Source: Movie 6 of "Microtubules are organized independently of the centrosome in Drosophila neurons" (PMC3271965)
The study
The authors ask whether the centrosome has a role in organizing microtubules in Drosophila neurons in the living animal. They follow microtubules in sensory neurons of the larval body wall, in control animals and in animals whose centrioles are disturbed by DSas-4 mutation or by laser.

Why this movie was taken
It is the control dendrite recording for the comparison with DSas-4 mutants. A living, intact larva carries one copy of the 109(2)80-Gal4 driver with EB1-GFP (control cross to yw). EB1-GFP binds the growing plus ends of microtubules, which can appear as small moving spots (comets); it is the only marker. The cell of interest is a class 1 ddaE dendritic arborization neuron; other neurons may also be labelled. Single confocal panel, apparently inverted grey scale (dark = more GFP). Labels in the first frame mark "dendrite" and "cell body". Printed clock 0 to 299 s, 180 frames, about 1.7 s apart. Scale bar 10 µm.

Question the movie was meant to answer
Do EB1-GFP comets move in the dendrite, and in which direction relative to the cell body?

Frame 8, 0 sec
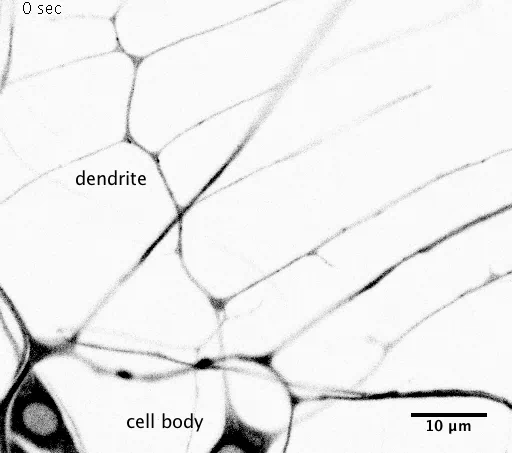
The class I neuron ddaE senses the larval body wall through a comb-like dendrite: a main trunk leaves the cell body and gives off long, thin side branches. Microtubules run through this arbor as tracks for motor-driven transport, so their orientation helps determine which cargo travels where. EB1 binds the growing plus end, so a moving comet reports one microtubule growing and which way it points. In other work on Drosophila dendrites, most plus ends in the main trunk point toward the cell body, the reverse of axons. The study asks whether centrioles help organize this array; this intact neuron sets the normal pattern for comparison with DSas-4 mutants.

The arbor is already established, with the trunk rising from the labelled cell body through several wedge-shaped branch points. EB1-GFP fills the cytoplasm and is paler in the nuclei, so a soluble pool outlines the cells. Neighbouring neurons also express it, and thicker, stronger-labelled processes, probably theirs, cross the ddaE trunk. Their intensity may reflect calibre and focus rather than more microtubule growth. Small EB1-GFP concentrations in the trunk and side branches could be comets, but also varicosities or pooled cytoplasm. Only movement can separate these, so growth direction is still unknown.

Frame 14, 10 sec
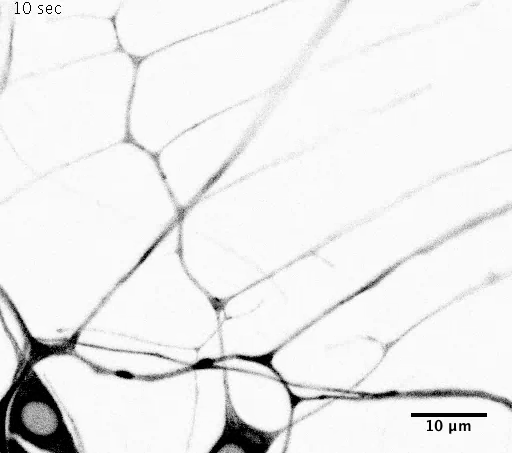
Microtubules in the ddaE trunk are growing toward the cell body. A compact EB1-GFP spot just below the branch point above the neighbour's crossing process moves steadily down the trunk toward that crossing, about 2.2 µm in 10 s, roughly 0.2 µm/s. The branch point stays put, so the spot is a comet and not a fixed varicosity. Its plus end points toward the soma, the orientation known from other fly dendrites (PMC3570434). A second comet, starting at the next branch point farther out, follows it in the same direction. EB1 presumably stays at the tip by rapidly binding newly added tubulin and leaving the older lattice behind.

On the side branch that joins the first branch point, two spots also advance toward the trunk. Just below the crossing, a short-lived spot shifts about 1 µm the other way, into the crossing, so one plus end there may point away from the soma; the neighbour's bright process makes this less secure.

The neighbour's process sharpened near its soma while several side branches faded, a shift in focal plane and not more or less microtubule growth.

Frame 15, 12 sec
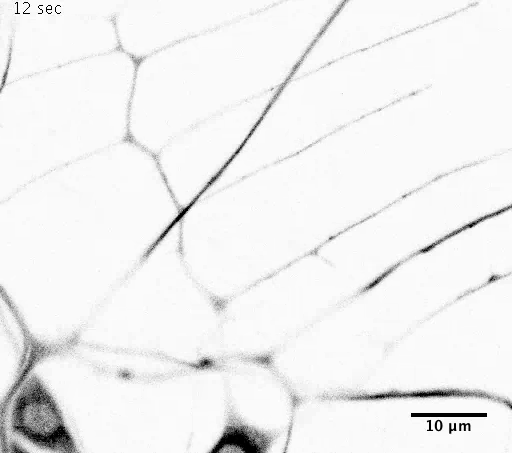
The dendritic tree moved relative to the imaging plane, but the trunk comet kept its course toward the cell body. EB1-GFP faded together in both cell bodies and their proximal processes while distal side branches sharpened, and every branch point kept its place. Soluble EB1-GFP could not redistribute across tens of micrometres in 2 s. The living body wall probably shifted slightly, perhaps through muscle contraction, bringing a different depth of the arbor into focus.

In the paler trunk the comet is weaker but still present, about 0.4 µm farther toward the crossing than at 10 s, as its earlier speed predicts. Its microtubule therefore kept growing, and the loss of contrast is blur, not EB1 leaving the tip. The sharper ddaE side branches show small EB1-GFP spots; two of them, on the branch joining the first branch point, continue the inward runs already under way.

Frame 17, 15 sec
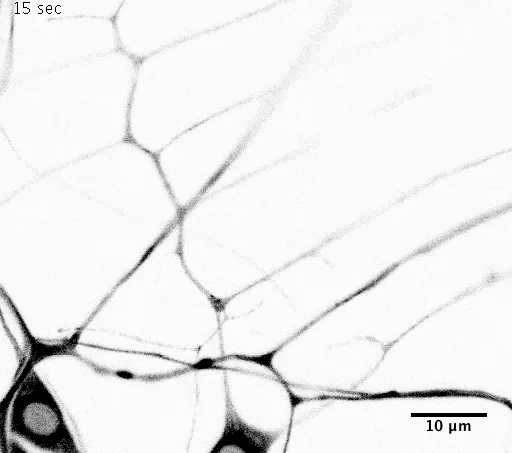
The comet in the ddaE trunk is still growing toward the cell body. It lies about 4 µm short of the crossing, some 1 µm beyond its place at 12 s, so its growth carried on through the blur. The route by which ddaE microtubules enter and leave the soma is also clear: the trunk runs unbroken from the cell body to its first major branch point.

EB1-GFP sharpened abruptly between 13 and 15 s in the somata and proximal processes while the distal side branches blurred, too fast and too widespread for protein redistribution. Because branch points barely moved sideways, deliberate refocusing now seems at least as likely as the muscle contraction I suggested at 12 s.

The two dense swellings on the processes crossing near the somata kept their positions, so they are probably cytoplasm-rich varicosities rather than comets. EB1-GFP also looks dense and uneven at ddaE's first branch point. Growing ends may gather there, but the wider cytoplasm could explain it.

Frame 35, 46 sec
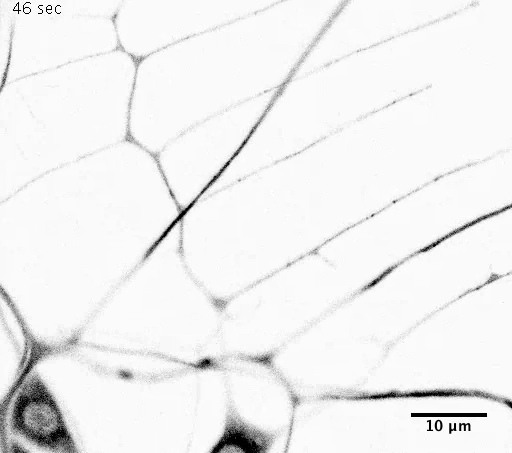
Microtubules in the ddaE trunk keep growing toward the cell body. The first comet enters the crossing by about 36 s. The one behind it passes through the branch point above the crossing at about 18 s and reaches 3 µm from the crossing by 46 s, about 5 µm in 26 s, or 0.2 µm/s. It came from farther out along the trunk, so its brightness at the branch point marks passage and not a new start. A third spot follows it.

On the side branch joining the first branch point, the leading comet runs about 6 µm toward the trunk, and another advances behind it. This branch therefore shares the soma-directed orientation.

Not every plus end agrees. A fainter spot leaves the trunk's first branch point and creeps about 2 µm up the curved stretch, away from the soma, at under 0.1 µm/s. It is probably a plus-end-out microtubule, a minority in other work on this neuron (PMC3570434).

The varicosities remain fixed. The somata dimmed, recovered and dimmed again while distal branches sharpened, so body-wall movement is more plausible than the deliberate refocusing I favoured at 15 s.

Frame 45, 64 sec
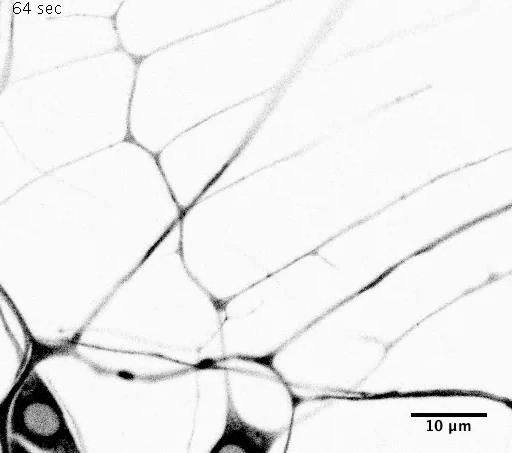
Microtubule growth in the ddaE trunk still runs mainly toward the cell body. The EB1-GFP comet above the crossing at 46 s enters the crossing by about 62 s, moving at roughly 0.17 µm/s, and the one behind it lies just short of the crossing at 64 s. A new comet leaves the branch point above at about 54 s, just as one on the joining side branch arrives there. This is probably the same plus end, entering the trunk and turning toward the soma. In other work, kinesin-2 on growing ends steers them this way at branch points (PMC5940173).

On the side branch that joins the first branch point, the leading comet covers about 3 µm toward the trunk, at 0.16 µm/s, and others follow it, so plus ends there point inward too.

A side branch that appears to leave the trunk at the crossing may differ: a spot near its base drifts slowly outward, at well under 0.1 µm/s.

The varicosities stay fixed while the somata sharpen, soften and sharpen again and distal branches fade, so the arbor is still moving in depth. Fewer visible spots distally therefore do not mean less growth.

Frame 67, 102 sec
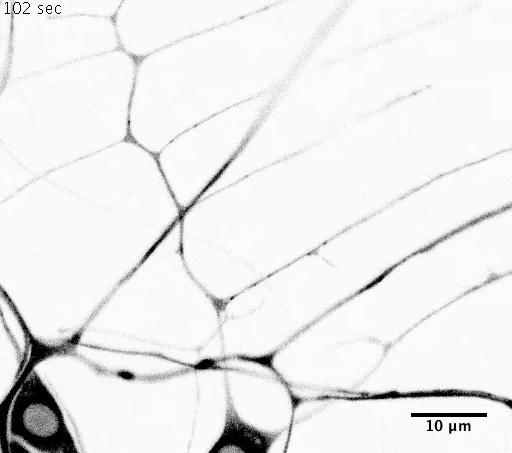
Microtubules in the ddaE trunk grow toward the cell body below the crossing too. A comet emerges just below the crossing at about 70 s and reaches the small spur at 102 s, about 4 µm at 0.12 µm/s. Ahead of it, another runs down the curved stretch toward the first branch point, about 3 µm from 76 to 102 s. On the side branch joining that branch point, the comet that began some 19 µm out at 0 s is now only about 2 µm from the trunk.

A clear exception appears farther out. On a side branch on the opposite side of the trunk, a comet grows inward and reaches its branch point at about 82 s. EB1-GFP gathers there, and by 97 s a comet leaves up the trunk, away from the soma; at 102 s it is almost 2 µm along. The same plus end probably made this turn. In other work, steering at branch points normally prevents this, because it adds a plus-end-out microtubule to the dendrite (PMC5940173).

The somata and varicosities paled briefly at 76 s while distal branches sharpened, then recovered in place: another focus shift, not EB1 loss.

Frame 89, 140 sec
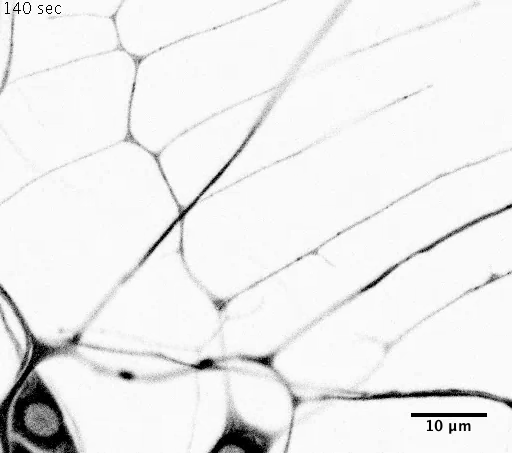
The ddaE trunk now carries growing microtubules of both orientations. The comet that left its branch point away from the soma keeps going, about 5 µm farther up the trunk by 140 s at roughly 0.14 µm/s, and meets a soma-directed comet coming the other way. The two pass, so both orientations share the same stretch.

Most growth still runs toward the cell body. The comet at the small spur at 102 s passes it and lies about 3 µm beyond by 123 s. The leading comet on the side branch joining the first branch point arrives there at about 108 s. A comet on another side branch reaches the branch point above the crossing at about 117 s, and one then leaves that point toward the soma, again suggesting steering. Far from the soma, a comet on the uppermost side branch runs about 3.5 µm inward by 140 s, at 0.1 µm/s.

Near the tip of the side branch that appears to leave at the crossing, a spot moves about 2 µm outward from 123 to 140 s, so some plus ends there point away from the trunk.

At 128 s the somata and varicosities sharpened as distal branches blurred, then reversed: another focus shift.

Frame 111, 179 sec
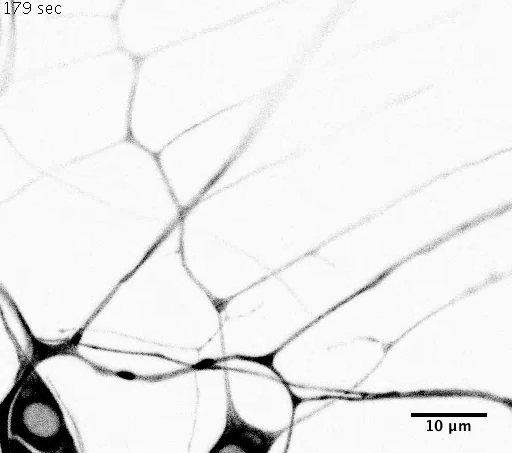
Microtubules keep growing toward the cell body along most of the ddaE trunk. The comet above the crossing at 140 s approaches the crossing by about 168 s. A different one is at the spur at about 160 s and has passed almost 3 µm below it by 174 s, so the spur's loss of signal at 167 s marks passage, not fading. The soma-directed comet far up the trunk advances about 6 µm. On the uppermost side branch, one reaches its branch point at about 161 s. The comet growing the wrong way, away from the soma, slows and reaches the next branch point out by about 172 s.

From 172 to 179 s, the somata, varicosities and proximal processes sharpen while the distal arbor blurs, so lost distal spots do not mean that growth stopped. Fine processes crossing the trunk also become clear, too fast and over too great a length to be sprouting. They were probably already there at another depth. A second dendrite now appears to leave the ddaE soma directly and feed the nearest side branch, so the trunk may not be the only microtubule route out of the soma.

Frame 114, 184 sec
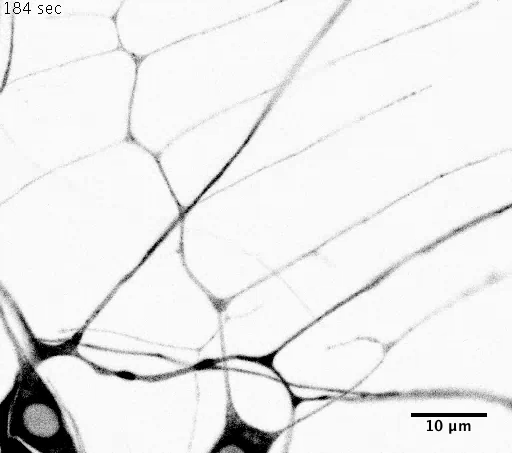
The body wall probably shifted in depth again, and growth carried on through it. The distal ddaE trunk and the neighbour's crossing process blurred almost away by 182 s, then returned sharply within 2 s with every branch point in place, far too fast for EB1-GFP to leave and refill the arbor. When the trunk refocuses, the soma-directed comet in its distal part lies about 1 µm nearer the cell body than at 179 s, as continuous growth predicts.

On the side branch joining the first branch point, two comets also reappear, each roughly half a micrometre or more closer to the trunk, including the one far out. Others remain visible on the distal side branches.

The fine process crossing the trunk was clearest when ddaE was most blurred and has nearly vanished now, which supports a separate process at another depth rather than a new sprout. The second dendrite leaving the ddaE soma stays continuous, strengthening that reading.

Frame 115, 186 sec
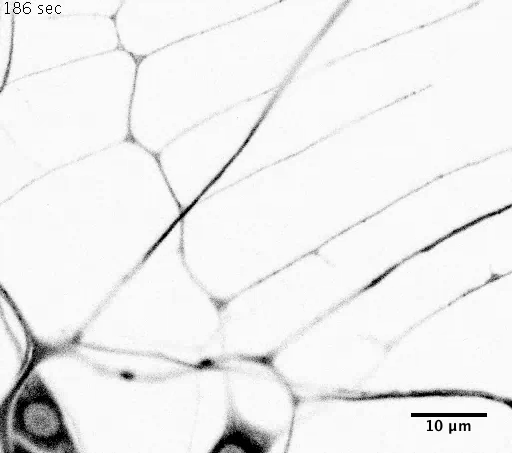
The arbor shifted in depth again, and these 2 s add little to the growth already under way. EB1-GFP paled together in both somata, the proximal ddaE trunk and the base of the neighbour's crossing process, while more distal stretches of the neighbours' processes sharpened. Branch points and the two varicosities held their places. A loss of EB1 from growing ends would not erase whole processes this way, because much of their signal is soluble protein.

The second dendrite shows how the arbor lies: its stretch near the ddaE soma blurred as a branch point farther out, bearing a short spur, came into focus. This dendrite probably slopes through the body wall, so its microtubules cannot all be followed in one plane.

On the side branch joining the first branch point, two comets each advance 0.1 to 0.2 µm toward the trunk. The step alone is too small to prove direction, but it continues their earlier inward runs while the branch points stay still.

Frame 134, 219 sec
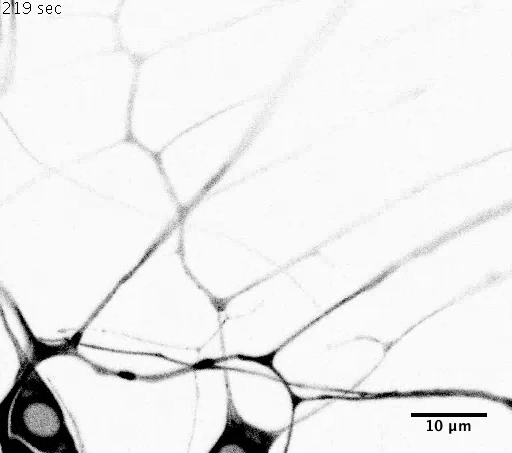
Microtubules keep growing toward the cell body through most of ddaE. In the trunk, one comet advances about 5 µm, passing the branch point above the crossing at about 208 s and continuing toward the soma. It has already come more than 20 µm from the distal trunk without leaving it at a branch point. Another enters the first branch point by about 200 s. On the side branch joining there, two comets each move 3 to 4 µm inward, and on the uppermost branch one moves about 2 µm inward. The comet that grew away from the soma is last seen beyond its second branch point, near 200 s.

The small swelling beside the trunk's spur stays in place throughout, so a local thickening sits there although growing ends also pass it.

By 219 s the somata and proximal processes are sharp while the distal arbor has blurred, the largest depth shift of this interval. The second dendrite is again continuous from the ddaE soma to a branch point bearing a fine curved side branch. The thin process crossing the trunk returns along its earlier course as ddaE blurs, so it is not a sprout. Fine, beaded processes near the somata also sharpen; their fixed beads are probably varicosities of another neuron.

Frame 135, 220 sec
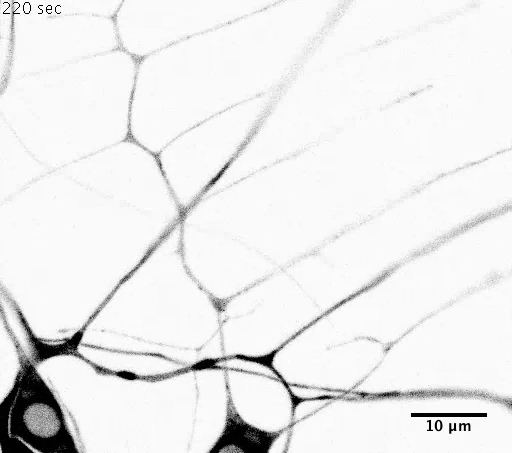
The body wall shifted in depth again, and this step is too short to add a growth direction. In under 2 s, a plus end at the speeds seen so far would advance only 0.2 to 0.4 µm, while EB1-GFP outlines sharpened along the whole distal ddaE trunk and its side branches, with branch points in place. Soluble EB1-GFP could not refill that much arbor so quickly. On the side branch joining the first branch point, the nearer comet from the previous interval is still where steady inward growth would place it.

The change was uneven. As the distal trunk sharpened, the outer part of the second dendrite and the neighbour's process crossing it near the soma both blurred. The two ddaE dendrites therefore probably slope differently through the body wall. The second dendrite's proximal stretch can now be followed across that neighbour's process to the soma, strengthening its assignment to ddaE.

Near the end of one long side branch, an elongated EB1-GFP concentration sharpens where a diffuse patch already lay. It could be one or more growing ends, but a local swelling explains it equally well.

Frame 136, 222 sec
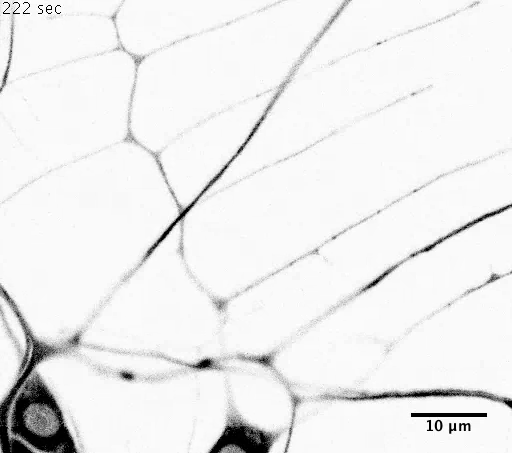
The body wall shifted in depth again, and the new plane shows microtubules still growing far from the soma. EB1-GFP paled along the proximal ddaE trunk, the base of the second dendrite and the neighbours' proximal processes, while outer stretches sharpened. Both varicosities and the branch points held their places, so EB1 was not lost.

The side branch joining the first branch point now carries several compact EB1-GFP spots about 6 to 7 µm apart. The two brighter outer ones coincide with comets that have been moving inward for about 45 and 110 s, so these are separate plus ends growing along one branch and not fixed swellings. The step itself, 0.2 to 0.4 µm, is too small to add a direction. Another spot lies far out on the side branch that passes the neighbour's long process; that branch can now be traced beyond the crossing.

The elongated concentration noted at 220 s, near the end of a long side branch, is now a smaller spot within the same stretch, so part of its length was probably blur. The second dendrite's outer branch point sharpened as its base faded, again supporting a sloping course.

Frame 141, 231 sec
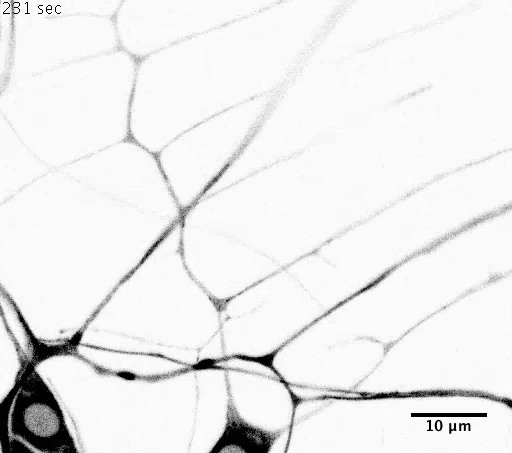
Microtubule growth continues toward the cell body while the arbor moves through the focal plane again. The somata and proximal processes softened at 224 s, sharpened within a few seconds, then stayed sharp while distal branches faded more gradually. On the side branch joining the first branch point, three EB1-GFP comets stay detectable in the blur and move about 0.8 to 1.3 µm nearer the trunk. In the trunk itself, one comet advances more than 1 µm toward the crossing.

The neighbour's crossing process shows the geometry well: its sharp stretch slid toward its soma as its outer part widened and paled. That is a sloping process passing through focus, not EB1 being transported. Both varicosities stayed put.

A fine, beaded, branching process now comes clear, crossing the ddaE trunk just below the first branch point and running down past the varicosity. It probably belongs to another neuron at a different depth, so its beads should not be counted as ddaE comets. The long thin process crossing higher up and the second dendrite's curved side branch also reappear along their earlier courses, again arguing against sprouting.

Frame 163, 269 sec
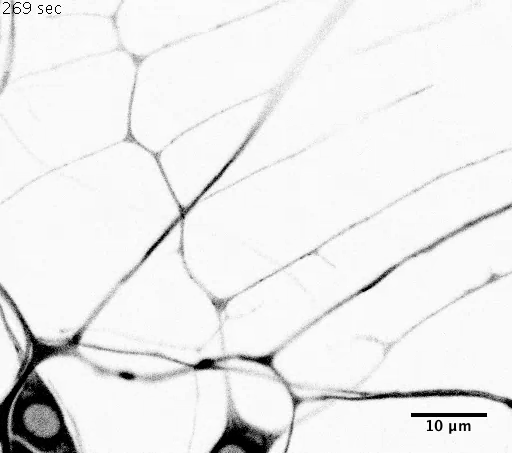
Microtubules in the ddaE trunk keep growing toward the cell body on both sides of the crossing. Above it, the comet that came from the distal trunk nears the crossing by 269 s. Below it, two comets share the curved stretch between the spur and the first branch point. The leading one is already below the spur at 256 s and moves to 38% of the way from first branch point to crossing by 269 s. The second lies at the spur at about 250 s and is about 2 µm past it at 269 s. Both grow at roughly 0.1 µm/s here, while the small swelling beside the spur stays put as they pass.

On the side branch joining the first branch point, two comets move 3 to 4 µm inward. The uppermost branch and the branch on the trunk's opposite side also carry inward-moving ends.

The body wall shifted less in depth here: the neighbour's crossing process sharpened near the trunk by 238 s and stayed so, while the deeper or shallower beaded process faded. The spot at the visible end of one side branch recurs in place, favouring a swelling or stalled end over a comet.

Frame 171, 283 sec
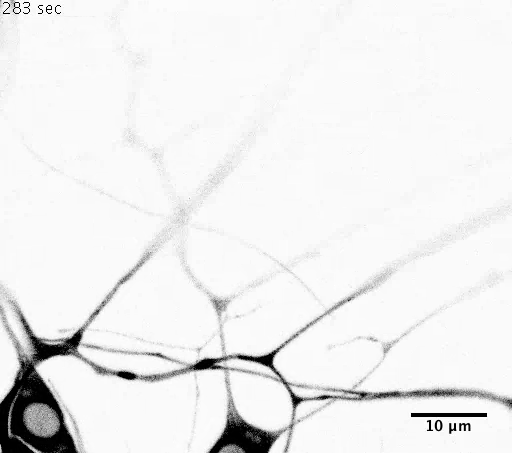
Microtubules in the ddaE trunk continue to grow toward the cell body. The two comets on the curved stretch between the spur and the first branch point keep their order and both advance: the leading one by about 0.8 µm to 276 s and more slowly or faintly traced after that, the second by about half a micrometre. Growth near 0.1 µm/s, slower than the first comets in the upper trunk, accounts for the small steps; neither spot is a local thickening.

On the uppermost side branch one comet nears the trunk, and another follows about 7 µm behind.

The body wall then shifted in depth, slightly at 276 s, back by 278 s, and strongly between 281 and 283 s. The distal arbor and outer stretches of the neighbours' processes blurred almost away, while the proximal processes and varicosities stayed sharp and in place. EB1-GFP could not drain from that much arbor in 2 s, so growth need not have stopped there. The second dendrite is again continuous with the ddaE soma, and the thin process crossing the trunk can be followed on both sides, again consistent with a separate layer.

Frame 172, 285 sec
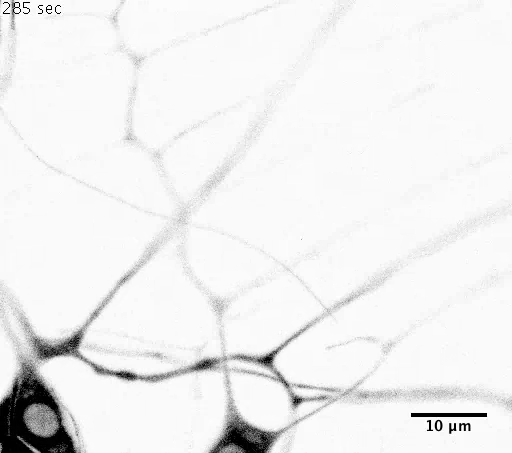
The body wall shifted in depth again, and these 2 s give no growth direction. The far ddaE trunk regained its EB1-GFP outline with branch points in their earlier places, and two of its distal side branches returned, so the loss at 283 s was not protein draining away. No compact spot can be followed in the trunk, whose stretch from the crossing to the first branch point is still blurred. Because the trunk beyond it is now sharper, the trunk probably undulates in depth and does not simply slope.

The two strands leaving the left-hand neuron's branch point also separate by depth: the upper one and the fine beaded process blurred, while the lower one stayed clear. Both varicosities paled but stayed put.

The thin process crossing the trunk stays distinct as distal ddaE returns, and can be traced just past the neighbour's long process. Its layer therefore overlaps in depth with parts of ddaE, so my contrast between the two was too strict.

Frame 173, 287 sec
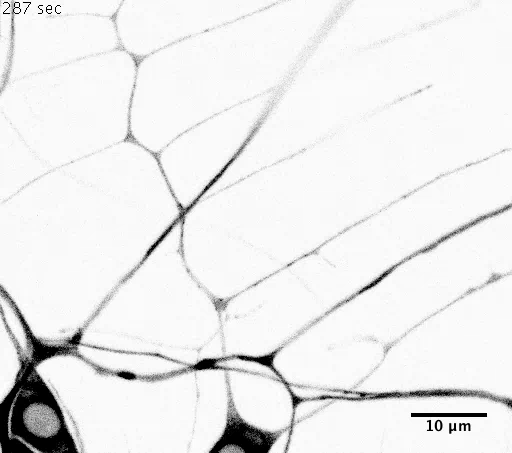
The body wall shifted in depth again. These 2 s are too short for a new growth direction, but the refocused arbor shows that ddaE's distal branches had kept their EB1-GFP. Nearly all the side branches and the trunk above the first branch point return with branch points in place, while the proximal trunk and the base of the second dendrite pale. This pattern fits a simple slope away from the soma. The trunk undulation I inferred at 285 s is less secure, because movement during that scan could have blurred only part of it.

The thin process crossing the trunk nearly vanishes as ddaE sharpens, so the two still lie mostly at different depths.

On the side branch joining the first branch point, two EB1-GFP comets reappear about 1 µm or less nearer the trunk than before the blur, and the two on the trunk's curved stretch do so too, nearer the soma. Their microtubules therefore kept growing while out of focus. The thickening by the trunk's spur and the spot near another side branch's tip recur in place, favouring local swellings or stalled ends.

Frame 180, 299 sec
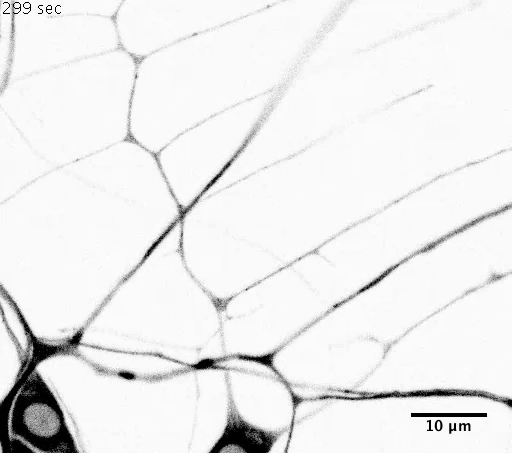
Microtubules keep growing toward the trunk in ddaE's distal side branches and toward the soma in the trunk. On the uppermost long branch, an EB1-GFP comet moves about 1.5 µm inward from 287 to 299 s, roughly 0.13 µm/s, and can be seen in every view. In the trunk just below the branch point where this side branch joins, another comet moves about 1.6 µm toward the soma at a similar speed. It appeared at that branch point, so it may have started there or passed through. Two comets on the branch joining the first branch point also advance, by about 1.3 µm each. The arbor stayed nearly steady in depth and its branch points held their places, as did the thickening by the spur and both varicosities.

Overall, most comets point their plus ends toward the cell body, as known from other fly dendrites (PMC3570434), and several were followed for more than 100 s. The polarity is not uniform: one comet clearly grew about 13 µm away from the soma along the distal trunk, and weaker outward runs appeared below the crossing and in at least one side branch.

